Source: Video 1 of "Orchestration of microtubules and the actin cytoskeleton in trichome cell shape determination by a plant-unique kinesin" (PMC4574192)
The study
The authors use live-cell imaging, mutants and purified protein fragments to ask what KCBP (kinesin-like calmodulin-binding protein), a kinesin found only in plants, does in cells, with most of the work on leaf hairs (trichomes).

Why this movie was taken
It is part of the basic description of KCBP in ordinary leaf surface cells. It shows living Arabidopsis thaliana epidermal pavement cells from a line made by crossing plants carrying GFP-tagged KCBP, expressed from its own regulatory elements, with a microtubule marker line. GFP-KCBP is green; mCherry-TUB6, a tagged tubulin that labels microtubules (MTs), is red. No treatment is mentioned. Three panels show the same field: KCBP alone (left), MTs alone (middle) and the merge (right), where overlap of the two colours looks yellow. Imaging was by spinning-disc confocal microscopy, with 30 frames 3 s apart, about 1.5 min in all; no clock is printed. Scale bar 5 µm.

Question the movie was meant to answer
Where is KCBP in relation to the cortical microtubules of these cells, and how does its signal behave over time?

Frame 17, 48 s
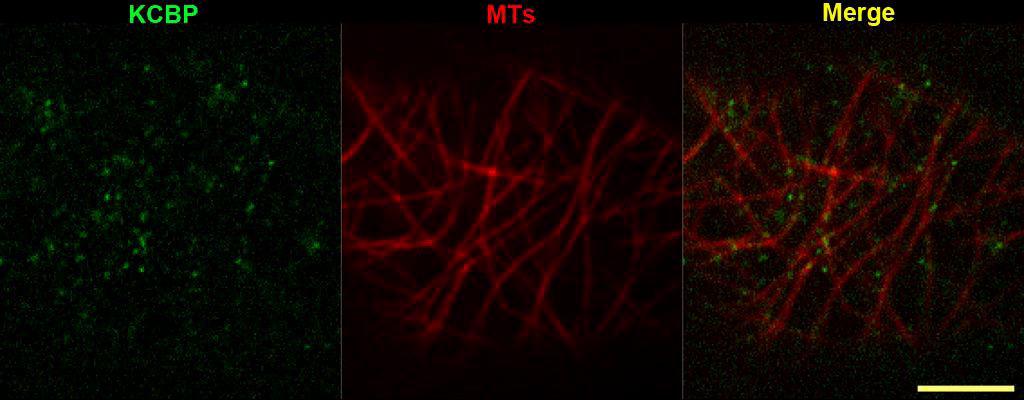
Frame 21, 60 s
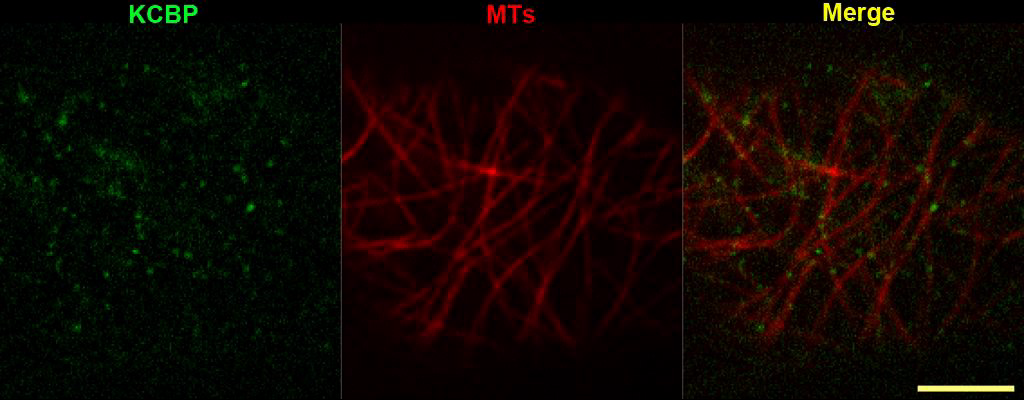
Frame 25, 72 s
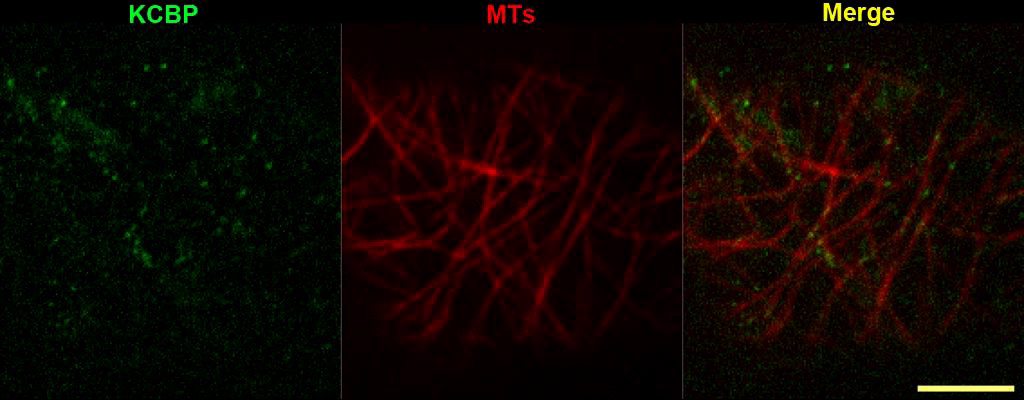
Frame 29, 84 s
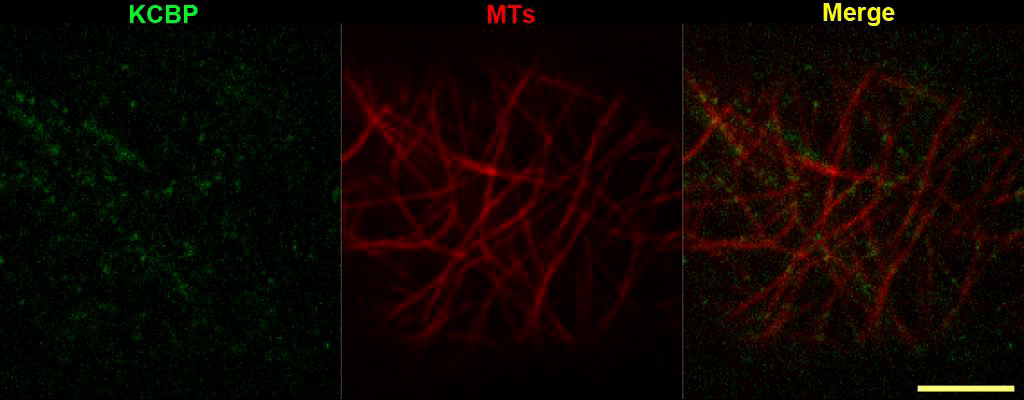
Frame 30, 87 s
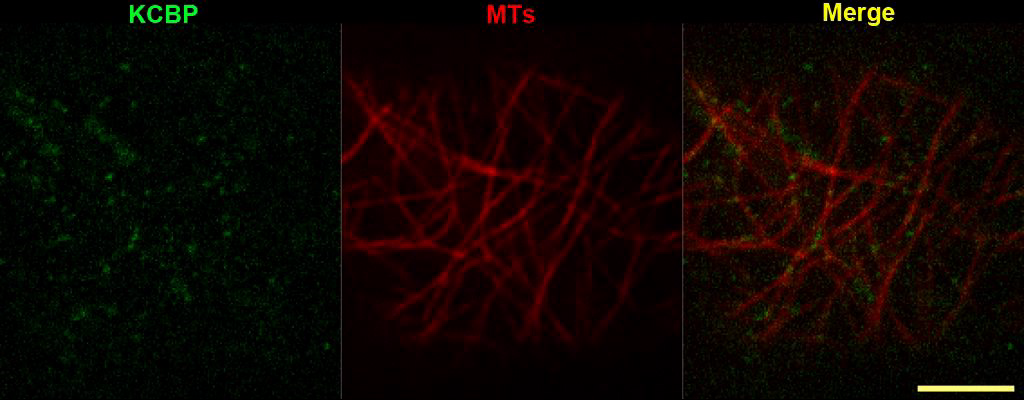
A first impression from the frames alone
KCBP puncta and diffuse KCBP align in a file that crosses several microtubules. Seen: at 75 s a file about 5 µm long crosses more than one microtubule and passes through a gap. A diffuse band lies roughly in line at its upper-left end, and at 78-81 s a diffuse streak continues beyond its lower end in nearly the same direction. A single microtubule does not explain this line. Inference: KCBP may be distributed along a second linear structure such as an actin cable, an ER strand or a cytoplasmic strand. Some puncta may sit where that structure meets microtubules, as expected of a protein able to contact both systems.

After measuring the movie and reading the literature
Row of KCBP dots is compatible with chance
In one cell, a short line of kinesin dots that seemed to ignore the microtubules is no straighter or fuller than lines arising by chance, and 7 of its 12 dot positions lie at a microtubule, so nothing in the movie requires a second track.

The tests that could prove a second track cannot be run here: no movie pairs KCBP and microtubules with actin, ER or a cytoplasm marker, and no drug was used. What follows concerns one row of dots in one cell.

The row is visible. At 72-81 s green dots line up over about 5.2 µm, clearest at 75 s, crossing several microtubules and a gap without any. No single microtubule follows it, so the reader was right there. But it is two clusters with few bright dots between, and its dot positions brighten and fade at different times.

Is it more than chance? Across the whole image, no: in 0 of 4 frames is the fullest strip fuller than in locally scrambled dots (p 0.77-1.00), and shuffled images match the row's line score in 5 of 24 trials. That score detects only dense, bright planted files. At the row's own place, 3 of 4 frames are ordinary, but frame 25 holds 7 dots against 3.8 expected (p=0.007). That result goes against me. It is uncorrected, chosen after looking, and 16 of 3600 overlapping strips in that frame are as full. Video 2 shows no excess in 12 of 12 sampled frames.

Are the dots on microtubules? I first overstated this. Of 12 distinct positions, 7 lie within 0.2 µm of a microtubule, but 47-48% of random points there do too. Across the cell bright dots are clearly enriched, 69% against 37%. The row itself therefore argues neither for nor against microtubule binding.

The haze is only roughly in line. The upper band runs at 32-42 degrees in frames 24-27 against the row's 66; the lower streak is parallel in frames 26-28 but 1.2-1.8 µm to the side. Diffuse green varies with red background between microtubules (r 0.30, positive in 302 of 418 tiles, strongest at zero lag). I infer cytoplasm drifting through the focal plane. This is untested; blur from new microtubules could also contribute, in the lower streak red rises before green, and Video 2 is weak (0.14) and does not separate background from microtubules.

The paper shows this cell in Figure 1, reports short-lived dots on microtubules, and shows the KCBP FERM domain binding actin in vitro. Figure 2 marks a line of KCBP dots in a trichome. It does not report KCBP on a strand in pavement cells.

Verdict: a row seen, a second track not shown. Probability that one exists here: about 8%.

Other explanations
Unseen, new or chained dim MTs along the file (about 15%): for, new or dim red segments nearby and compression blocks hide faint MTs; against, no ridge in the gap. Actin cable carrying KCBP (about 8%): for, the FERM tail binds F-actin in vitro, 5 of 12 sites are off detected MTs and frame 25 is dense; against, no actin channel, fill is ordinary in frames 26-28, two clusters. ER strand (about 5%): for, moving patchy haze; against, no ER marker, and covariance with red background is not specifically predicted. Cytoplasmic strand that places the puncta themselves (about 7%): for, haze at both ends; against, upper band angled differently and lower streak offset by over 1 µm. Artefacts: green in red panel 0.1, so little displayed bleed; frame differences show no splice; bleaching 35%; drift at most 0.1 px; none makes a line.

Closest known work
PMC4574192 (source, opened): nearest. Same cell and puncta on MTs, FERM-F-actin binding in vitro, linear rows of puncta along transverse trichome pattern; differs: no KCBP on a non-MT strand in pavement cells. Left as new: only an unproven, chance-compatible row. PMC5074588 (TCS1, KCBP partner, opened): puncta along MTs in pavement cells; different protein, no MT-crossing file in passages read. PMC4451249 (review on actin-MT linking motors, opened, searched words gave no match): abstract-level precedent only. PMC5852081 (OsKCH2, abstract only): kinesin-14 that moves actin on MTs. PMC3689661 (KCBP dimerisation, abstract only): structure, no localisation there.

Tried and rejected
My first reading, that the file is mostly MT-bound, was too strong: repeat detections inflated 7 of 12 sites to 19 of 26, and the local random baseline is 47-48%. Strip-fill test: no excess image-wide, but frame 25 at the file's own place is high. Random spots weighted to MTs give fuller strips still (means 8.8-10.0). Line-contrast test: no excess, low sensitivity. No MT ridge through the gap; local MTs often 40-80 deg off the file. Video 2 strip test negative in 12 of 12 frames; a first run of it failed on scale-bar reading and was discarded. Six literature searches found no report of KCBP on strands in pavement cells.

